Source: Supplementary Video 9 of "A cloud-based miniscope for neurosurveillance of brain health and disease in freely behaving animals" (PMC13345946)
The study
The authors build a small head-mounted microscope that records neuronal activity and several blood signals from the cortex of freely behaving mice for a day or longer, and use it in healthy mice and in seizure and brain tumour models.

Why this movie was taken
It is part of the seizure experiments. Unanaesthetised C57BL/6J mice expressing GCaMP6s received an intraperitoneal injection of PTZ, a GABA-A antagonist, to induce a seizure. Columns are four mice (M1–M4), viewed through a cranial window about 3 mm wide over sensorimotor cortex. Rows: NeuACT, neuronal calcium signal corrected for blood absorption (green, 0–35 z); ΔHbT, change in total haemoglobin, a measure of blood volume (grey, −50 to +30 µM, brighter is more); CBF, blood flow from laser speckle (blue low, red high, 0–500 a.u.); HbSAT, intravascular oxygen saturation (30–100%). CBF and HbSAT are denoised for display. Frames are 5 s apart; printed time 0 is each mouse's peak NeuACT. Scale bars 500 µm.

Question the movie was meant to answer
Do neuronal activity, blood volume, blood flow and oxygen saturation change around a PTZ-induced seizure, when and where, and does this differ between mice?

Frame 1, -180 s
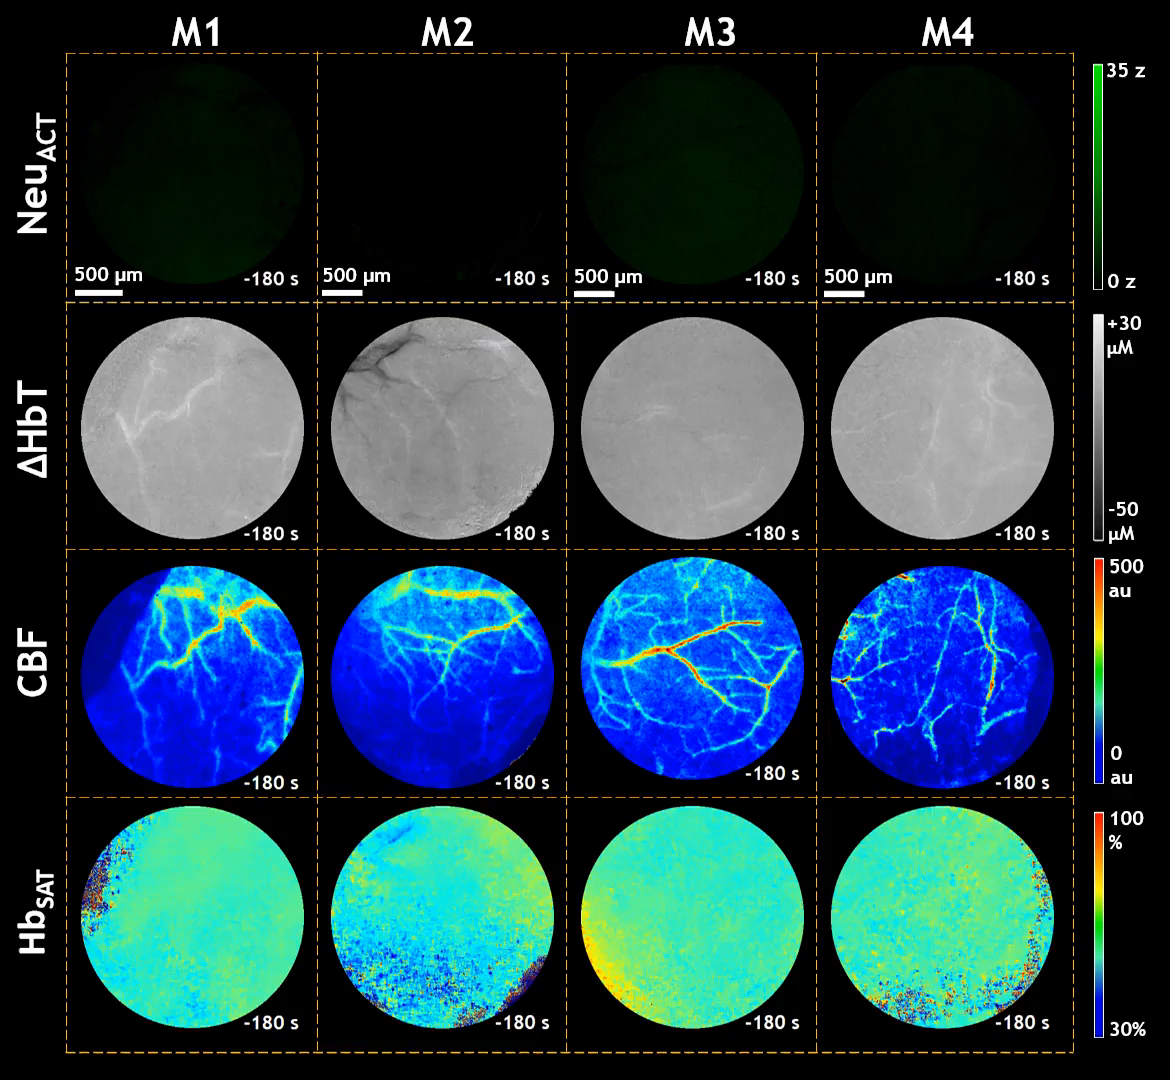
In each mouse, the cortical network is still well short of its seizure peak, three minutes away. Excitatory neurons in sensorimotor cortex are normally restrained by interneurons releasing GABA onto GABA-A receptors. PTZ blocks these receptors, so recurrent excitation can escalate into synchronous firing, which GCaMP6s reports as rising intracellular calcium. Firing costs ATP and oxygen, and in healthy cortex active neurons and astrocytes signal arterioles to dilate, so blood supply normally outpaces consumption. The experiment asks whether that coupling holds when demand becomes extreme.

For now neuronal calcium is low: NeuACT is faint in M1 and M3 (about 2-3 z), weaker in M4 and absent in M2. Perfusion is well maintained, with CBF fastest in branching pial vessels and lower in the tissue between them, where capillaries are unresolved. HbSAT is mostly around 57-61%, plausible for mixed arterial, capillary and venous blood; the speckled margins are probably unreliable measurements. Blood volume is fairly even, but some surface vessels in M1, M2 and M4 already carry slightly more haemoglobin than surrounding cortex, while a vessel tree at M2's edge carries less, perhaps through constriction. The frame does not show when PTZ was given, so this may be an early drug state rather than true rest.

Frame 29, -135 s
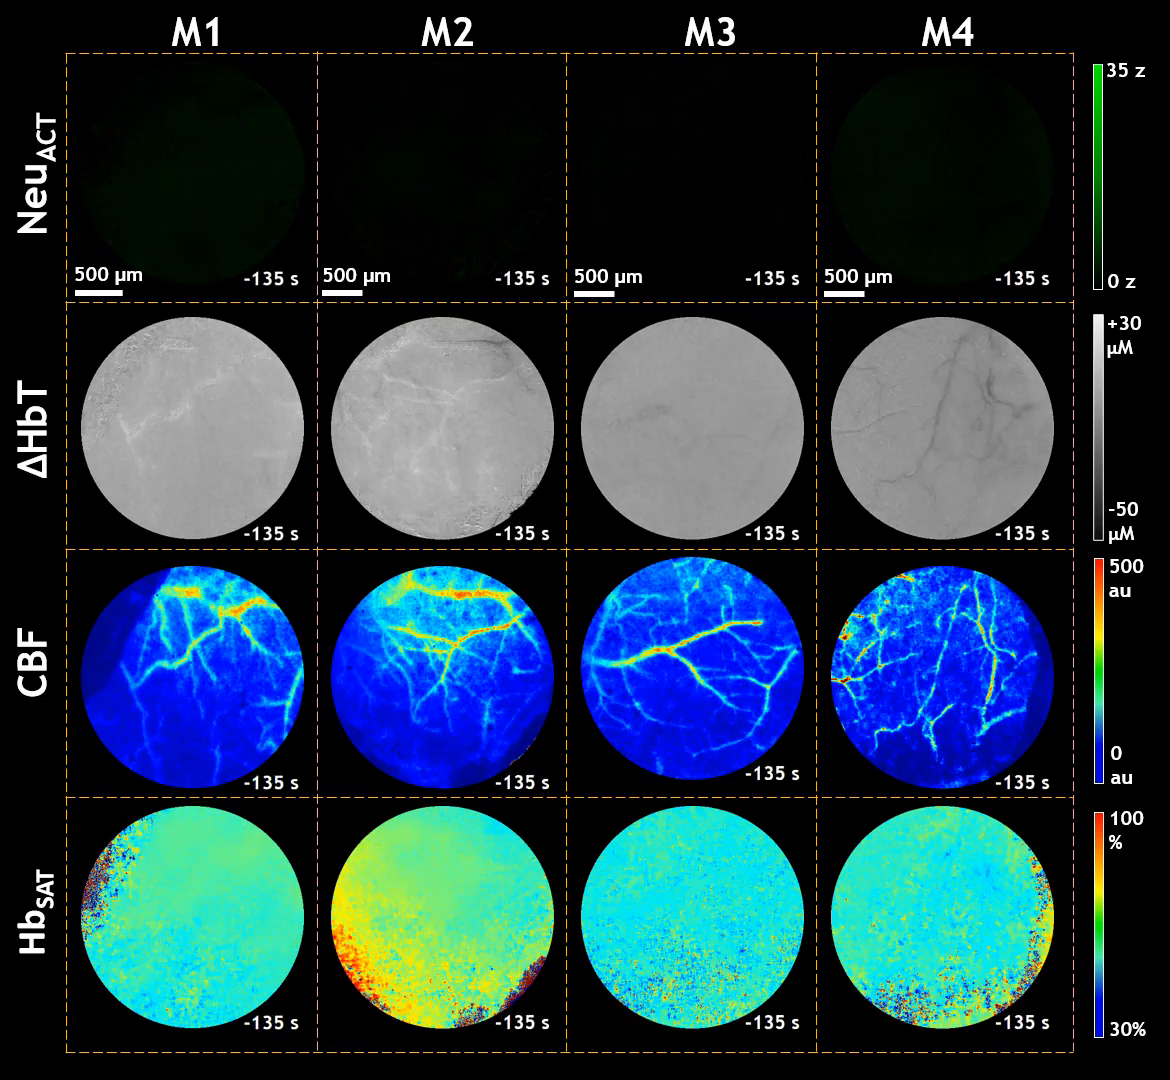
M1, M2 and M4 go through brief, weak neuronal activations that their vessels answer with more blood than the tissue consumes: functional hyperaemia, with coupling still intact. In M2, NeuACT is absent at -160 s, reaches about 3 z across the window by -150 s and is nearly gone by -135 s. Its blood volume and CBF rise by -150 s, in pial branches and the tissue between them, and HbSAT climbs from about 52% to 68% by -140 s. Dilating arterioles probably drive this, bringing fresh arterial blood. HbSAT stays high as CBF eases, fitting a slow return, though the extreme margin values are doubtful.

M1's neurons rise just as much at -160 and -145 s, and M4's at -145 s, and each time blood volume and oxygen are raised too. Movement or arousal could cause all these events as readily as early PTZ discharges.

M3 moves the other way: NeuACT fades by -170 s, then CBF and HbSAT settle lower, so its earlier state was the raised one. M2's dark vessel tree faded within 5 s, and paired dark and bright vessel edges at -145 s suggest brain movement rather than constriction.

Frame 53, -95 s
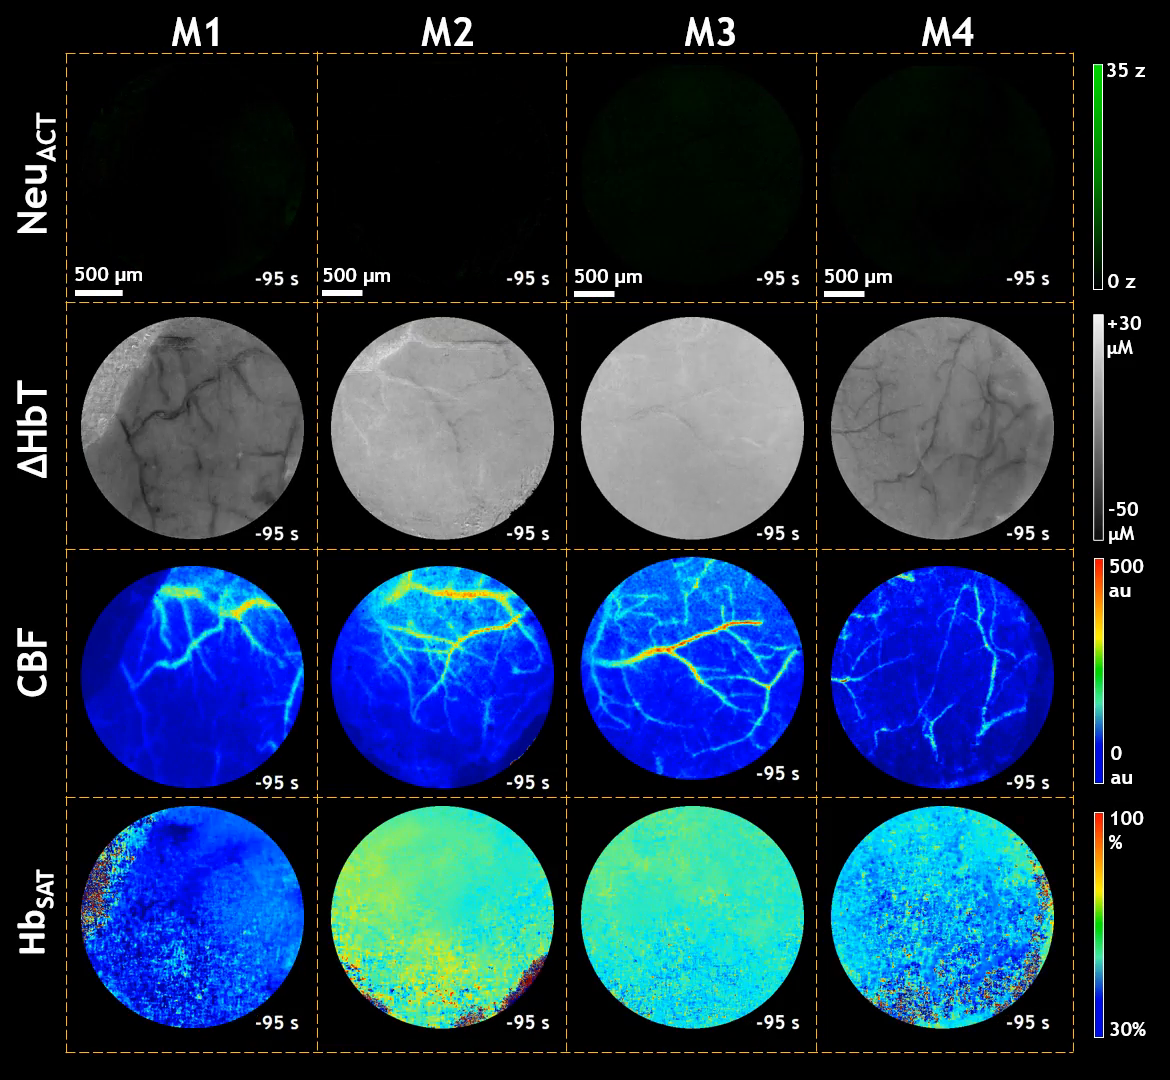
M1's cortex loses its blood supply well before the seizure peak. A brief surge in CBF around -130 s, with NeuACT faintly raised, gives way by -115 s to slower flow, falling blood volume and HbSAT in the mid-40s. At -95 s surface vessels and tissue hold still less haemoglobin, although CBF has recovered slightly. NeuACT is no higher, apart from a faint patch at one margin, so reduced delivery explains the desaturation better than greater consumption. Arteriolar constriction would do this, as would a PTZ effect on breathing or blood pressure; a fall in firing below baseline could also withdraw supply, and a scale that starts at 0 z would hide it. M4 drifts the same way, with less flow, volume and oxygen, but it has dipped and recovered once already.

M3 does the opposite: faint, window-wide NeuACT accompanies higher CBF, blood volume and HbSAT, fitting intact coupling. M2's vessels fill again around -110 to -105 s without visible NeuACT, which weakens my reading of its earlier hyperaemia as purely neuronal; vasomotion or systemic changes may contribute.

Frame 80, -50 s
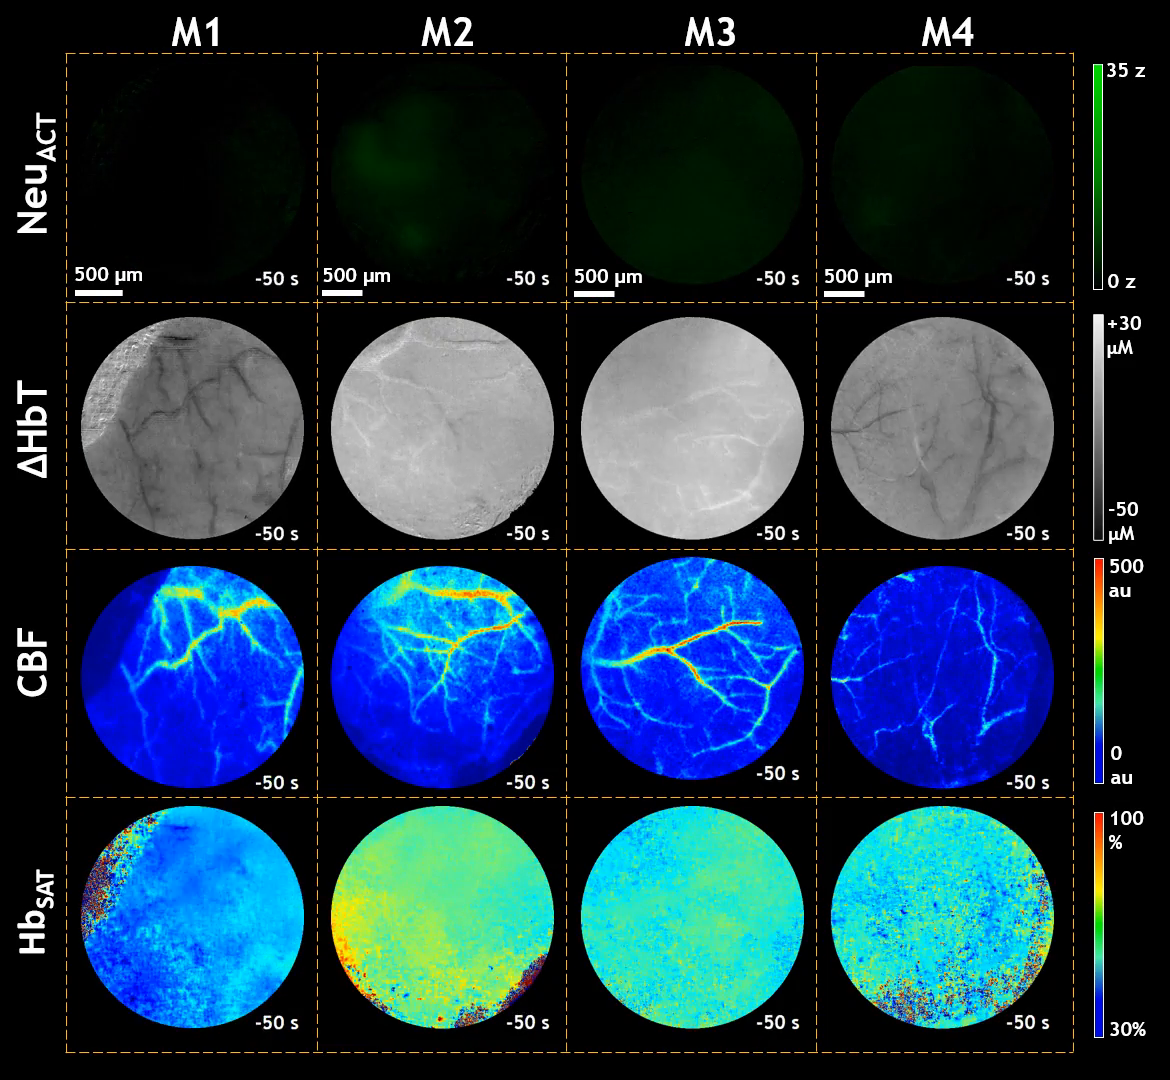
M2's cortex begins to discharge focally. By -50 s two patches of neurons on one side raise their calcium, where NeuACT was absent at -60 s and only faint and diffuse at -65 s. Local recurrent excitation is probably escaping inhibition, though one frame cannot show whether this is the seizure focus. Nearby HbSAT was already high by -80 s, so that oxygen surplus is not a response to these patches.

M3's neurons are more broadly active from -70 s. CBF rises with them and surface branches fill by -50 s, but HbSAT drifts from about 64% to 58%, so consumption may be starting to catch up with supply.

M4 couples poorly: faint NeuACT appears from -65 s as CBF falls, yet blood volume and HbSAT partly recover. Its higher CBF at -90 to -75 s, with low oxygen, could include movement, which raises speckle flow.

M1's supply swings rather than recovers: vessels and tissue refill and reoxygenate at -85, -70 and -55 s, then lose both within 5 s each time and are depleted again at -50 s. Faint neuronal activity accompanies the -70 s refilling but not those at -85 and -55 s, so slow vasomotion or a systemic oscillation probably contributes.

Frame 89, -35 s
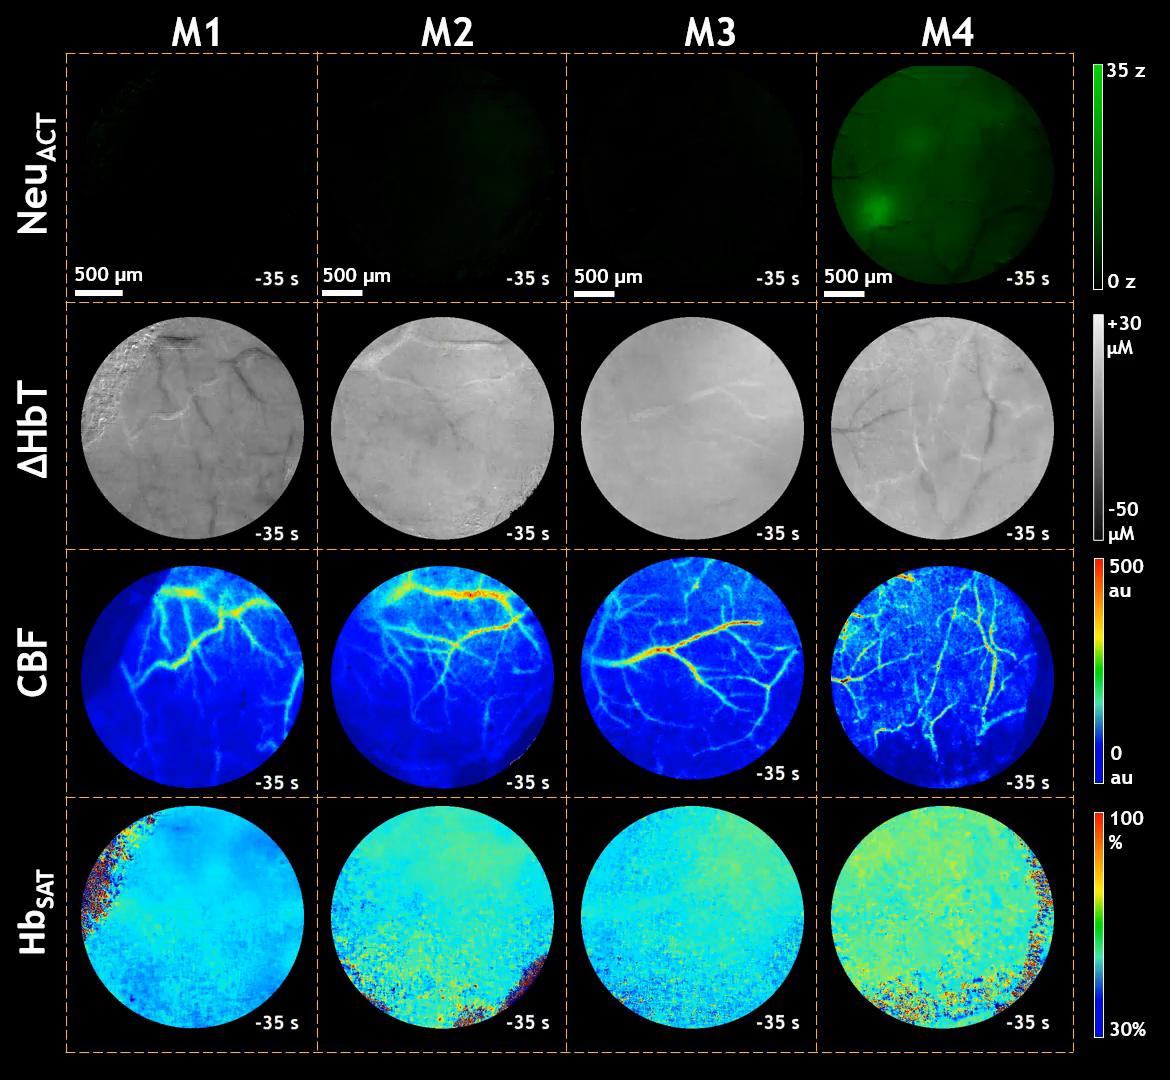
M4's cortex now recruits neurons across the whole window. A patch only faintly active since -50 s becomes the strongest site at -35 s, as NeuACT rises everywhere within one 5 s step. Disinhibited circuits are probably spreading excitation from or through it, though the sampling is too coarse to show direction. Blood volume, CBF and HbSAT all rise in the same step, from a trough at -40 s, so supply still exceeds consumption. HbSAT was also high at -45 s without such activity, so vascular swings or movement may contribute.

M2's two patches are gone by -45 s, so I was too quick to call them the start of sustained discharge. At -40 s weak activity on the opposite side coincides with local filling of vessel branches and higher HbSAT, fitting local coupling; both then fade.

M3's NeuACT, blood volume and CBF subside together. M1's vessels refill and HbSAT recovers without visible neuronal activation, again favouring a vascular or systemic cause.

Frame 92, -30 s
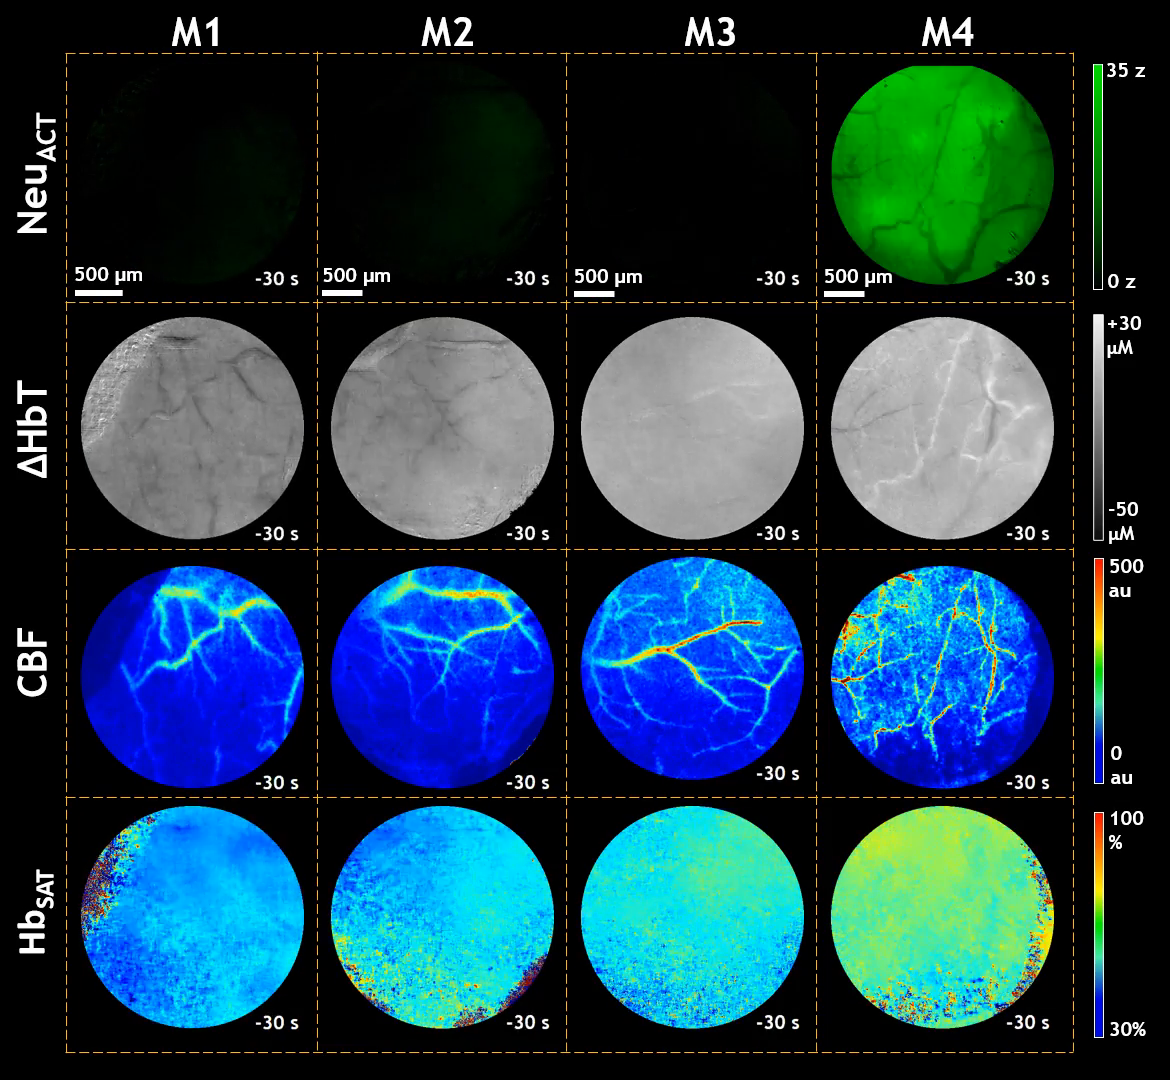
M4's cortex escalates from patchy recruitment into widespread, seizure-scale discharge. Within 5 s NeuACT nearly triples to about 25 z across the window, and the earlier strongest patch barely stands out because neurons around it have caught up. With GABA-A inhibition blocked, recurrent excitation probably sustains this synchrony, though 5 s sampling cannot show a spreading front. The vessels respond quickly: several pial branches fill with blood, CBF rises in vessels and tissue, and HbSAT edges further up, to about 64% in the tissue and nearer 67% around the filling branches. Supply therefore still outpaces consumption despite strong firing. The filling is selective, with some vessels gaining much less, which fits arteriolar dilation; convulsive movement could inflate CBF.

M2 loses blood volume, flow and oxygen, mainly on the side away from its faintly active neurons. Those neurons keep a better local supply, consistent with coupling. M1's refilling reverses modestly: its pial tree loses some blood and HbSAT falls a few percent, with only a trace of NeuACT, so its supply remains unstable. M3 stays quiet, although flow rises in its vessels and tissue.

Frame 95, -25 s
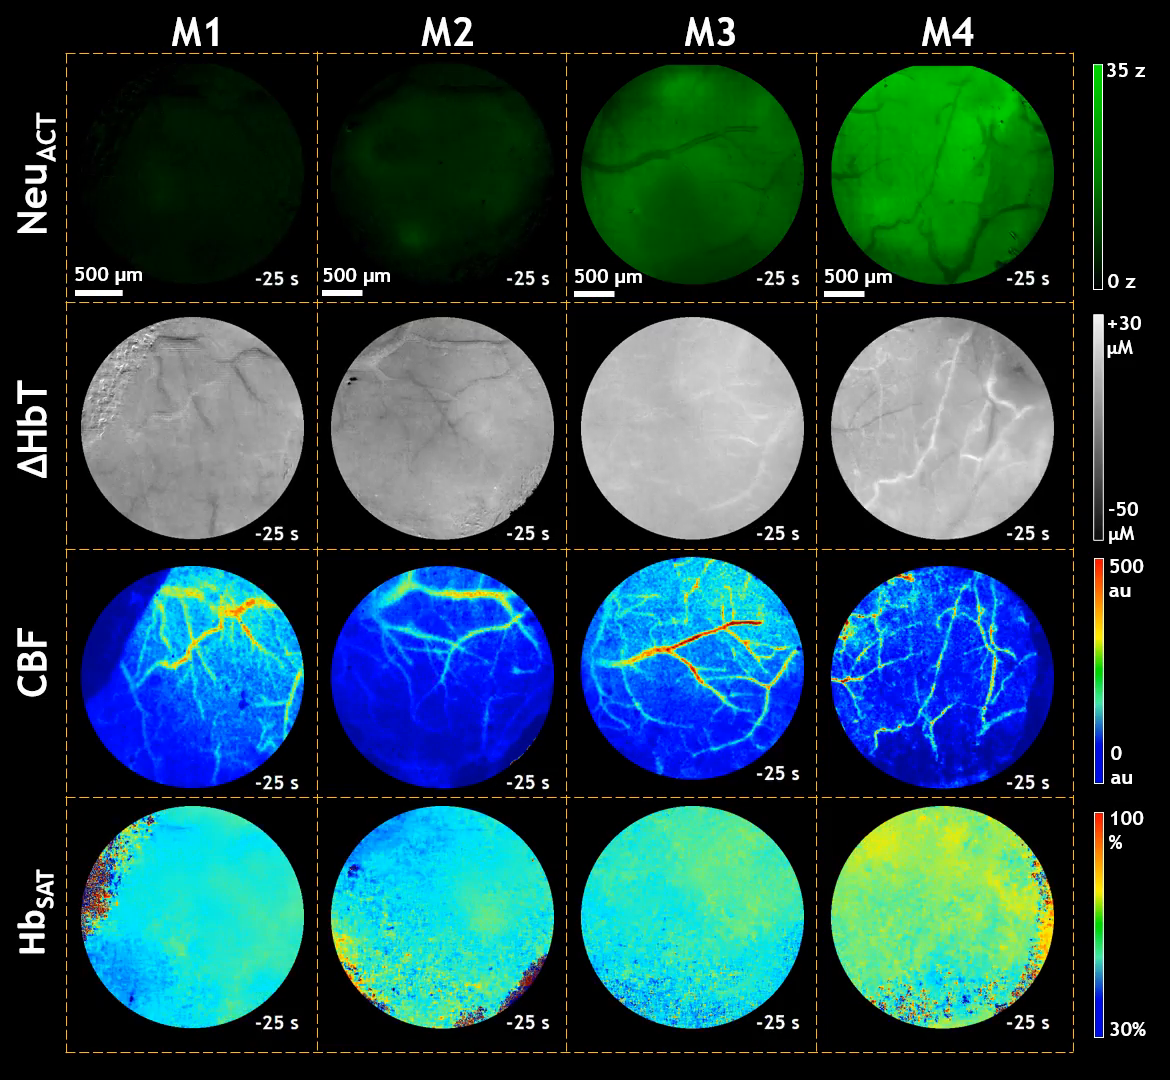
M3's cortex switches from near silence to broad discharge within one 5 s step. NeuACT rises across the whole window, most strongly in one marginal patch, so disinhibited excitation has probably recruited the network faster than this sampling can follow. Its vessels answer in the same step: blood volume rises through the tissue, and the curved vessel at one side, which fills first in the study's dye-transit movie of a matching window and so is an artery, gains blood and flow. HbSAT edges up, so supply still covers the new demand.

M4's neurons hold a plateau near 24-25 z. Its pial branches swell with more blood and HbSAT climbs a little, yet CBF falls sharply. Well-oxygenated blood argues against failing delivery, so the -30 s CBF was probably inflated by movement. One margin loses blood volume while its neurons stay active, perhaps through local constriction or diversion.

M1 regains flow, volume and oxygen with faint, window-wide NeuACT, this time compatible with coupling, although so diffuse a CBF rise could include movement. M2 gains a weak neuronal patch, but its local volume and oxygen rise is centred elsewhere, so coupling there is unproven.

